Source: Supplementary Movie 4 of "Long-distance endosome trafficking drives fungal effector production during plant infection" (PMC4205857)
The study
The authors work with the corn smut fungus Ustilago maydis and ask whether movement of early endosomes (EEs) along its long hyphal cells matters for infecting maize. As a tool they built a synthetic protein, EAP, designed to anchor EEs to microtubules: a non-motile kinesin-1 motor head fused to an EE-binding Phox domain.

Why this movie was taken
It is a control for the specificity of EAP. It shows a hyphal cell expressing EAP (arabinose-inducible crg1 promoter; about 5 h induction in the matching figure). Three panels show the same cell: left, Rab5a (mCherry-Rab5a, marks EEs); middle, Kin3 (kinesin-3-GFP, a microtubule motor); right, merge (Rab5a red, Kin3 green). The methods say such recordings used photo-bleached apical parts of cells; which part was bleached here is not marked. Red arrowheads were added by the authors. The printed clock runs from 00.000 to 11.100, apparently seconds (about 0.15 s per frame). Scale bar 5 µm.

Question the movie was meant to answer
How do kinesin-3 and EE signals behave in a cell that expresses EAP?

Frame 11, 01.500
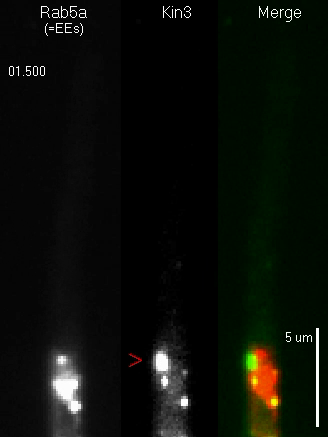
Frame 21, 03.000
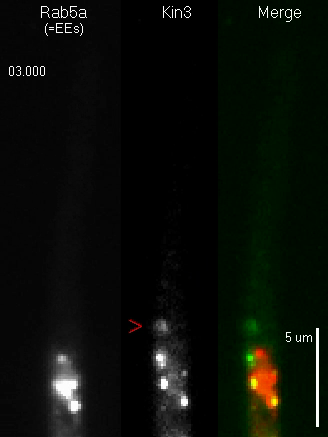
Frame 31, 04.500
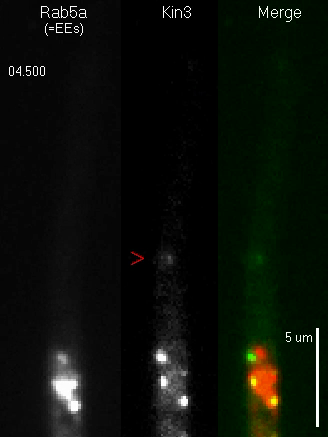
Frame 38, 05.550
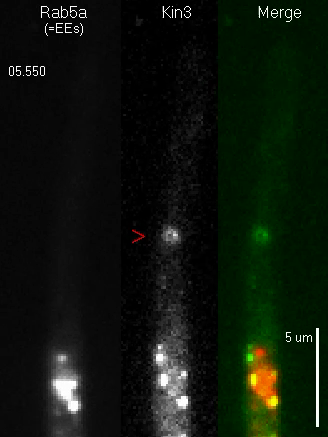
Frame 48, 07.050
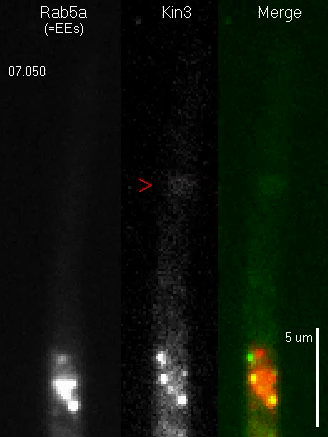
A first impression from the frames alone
Kinesin-3 runs about 14 µm to near the cell end without detectable early endosome. Seen: one Kin3 signal leaves the fixed Rab5a cluster and advances at about 1.5 µm/s on average, stalling at times but with no sustained reversal. No Rab5a is detectable beside it, even in its most compact moments (about 9.45, 10.05 and 10.65 s). Known: early endosomes are this motor's main described cargo in this fungus, and mammalian kinesin-3 is autoinhibited without cargo. Inference: EAP leaves at least one track usable, and either active kinesin-3 can run long distances without an endosome or it carries an unlabelled membrane. The specificity result is what the control was made to test; the unexplained part is why a motor without visible endosome stays active and processive. It is a single run, and a very dim endosome is not excluded.

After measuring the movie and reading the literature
Endosome motor travels with almost no endosome marker
In the one filmed smut-fungus cell whose endosomes are pinned in place, one patch of the motor kinesin-3 travels about 14 µm toward the cell end with at most a trace of endosome marker on it, which is what the authors themselves plotted and counted.

This rests on one run in one cell. It cannot show what the motor carries, or whether EAP matters, because the movie has no membrane marker and none of the three other movies I opened has a Kin3 channel.

The run is real. A patch of kinesin-3-GFP enters the pinned endosome cluster from behind, passes through it, nearly stops, then travels 13.7 µm toward the visible cell end at a mean of 1.6 µm/s, slowing at times but never reversing beyond a few pixels. The first reader's account holds except for the starting point, which is not the cluster's front.

Does an endosome ride with it? Not a normal one. An added copy of a static endosome at 10% strength would read 4.1 grey levels and at 3% would read 1.6; the measured value is about 0.5. But it is not zero. A trace of red moves with the motor in 7 of 7 time blocks (95% interval about 0.3 to 0.7), equal to about 1.4% of the reference endosome and 2% of the green signal. Leakage of green light into the red channel would explain it, yet my control for that was inconclusive: a stationary Kin3 patch showed a similar ratio with a large error, and the runner's red followed its green only weakly. A very dim endosome fragment therefore stays open at about 15%. Bleaching is unlikely, because the patch arrives from the Rab5a-bright cluster.

The authors already report this. Their text cites the movie for endosome-independent Kin3 motility, Fig. 2c plots it as unbound to stationary endosomes, and Fig. 2e counts such signals as about 14% with EAP and 4% without in hyphae. Runs without an endosome thus also occur in cells without EAP, but less often. The supplement's legends add no Kin3 motility data.

Why the motor stays active is untested. Full-length mammalian KIF1A is largely inactive without cargo, and an active truncated form averaged 1.24 µm per run, so a lone free motor is not the first choice, although kinesin-3 dimers are described as superprocessive (abstract). I favour several motors on a Rab5a-negative membrane, about even odds, because the paper notes a link of Kin3 to secretion; cargo-free motors come second. The rise with EAP may reflect released motors or a changed denominator.

I score it low: true, but the source paper's own result.

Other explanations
1. Cargo-free active kinesin-3, or a cluster of it, about 30%. For: the reported rise with EAP fits motors lacking their usual cargo. Against: active truncated KIF1A averaged 1.24 µm per run in vitro, though kinesin-3 dimers are called superprocessive (abstract only). Motor number unknown.
2. A very dim or Rab5a-poor early endosome or fragment, about 15%. For: the red excess is reproducible, 7 of 7 blocks, and it does not clearly follow green; the upper Rab5a spot also loses roughly 10% relative to cytosol at frames 14-18. Against: the size is only about 1.4% of a static endosome, and a few percent of bleed-through would give the same.
3. Bleached mCherry on a real endosome, about 3%. Apical bleaching was used, but the signal arrives from the bright cluster.
4. Misregistration or display artefact, about 2%. Panels are offset 5 px vertically, but no offset within ±12 px vertically and ±9 px horizontally gave more than 0.68 grey levels of red.

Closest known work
PMC4205857 (source, opened): nearest; same run, same reading, with a population count. Left over: only a detection limit for Rab5a and the trace of co-moving red; no new biology.
PMC4148197 (opened, passages): fungal endosome motility review; kinesin-3 binds endosomes through the Hook complex and is released at pauses. Same motor; no EE-free runs in those passages.
PMC2661964 (opened, passages): mammalian KIF1A autoinhibited at full length, truncated dimers processive. Other organism and constructs.
PMC3282709 (opened, passages): Aspergillus kinesin-3 UncA, cargo 'to be defined'. Different question.
PMC4895713 (opened, passages): U. maydis organelle positioning in kin3 and hok1 mutants; no Kin3 tracking in those passages.
PMC6861319 (abstract only): superprocessive kinesin-3 dimers.

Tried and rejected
Tried: kymographs in both channels, time-shifted paths, injection of a scaled real endosome, offset search, detrended stacks, static-subtracted red with block bootstrap and a temporal bleed-through control.
Withdrawn from my first draft: that the offset search found no red. It found a tiny significant excess. Bleed-through is plausible but not shown.
An endosome leaving the cluster with the motor: cluster red falls at frames 14-18, but cytosolic red falls too (4.4 to 3.4), so mostly display gain; a roughly 10% residual remains unexplained.
Static Kin3 patches as controls: at y=299 red was 1.29 with green 1.05, at the upper patch red was -2.2, both dominated by neighbours or gradient.
Not found in the open collection: the 2014 Hook paper and the earlier secretion papers.

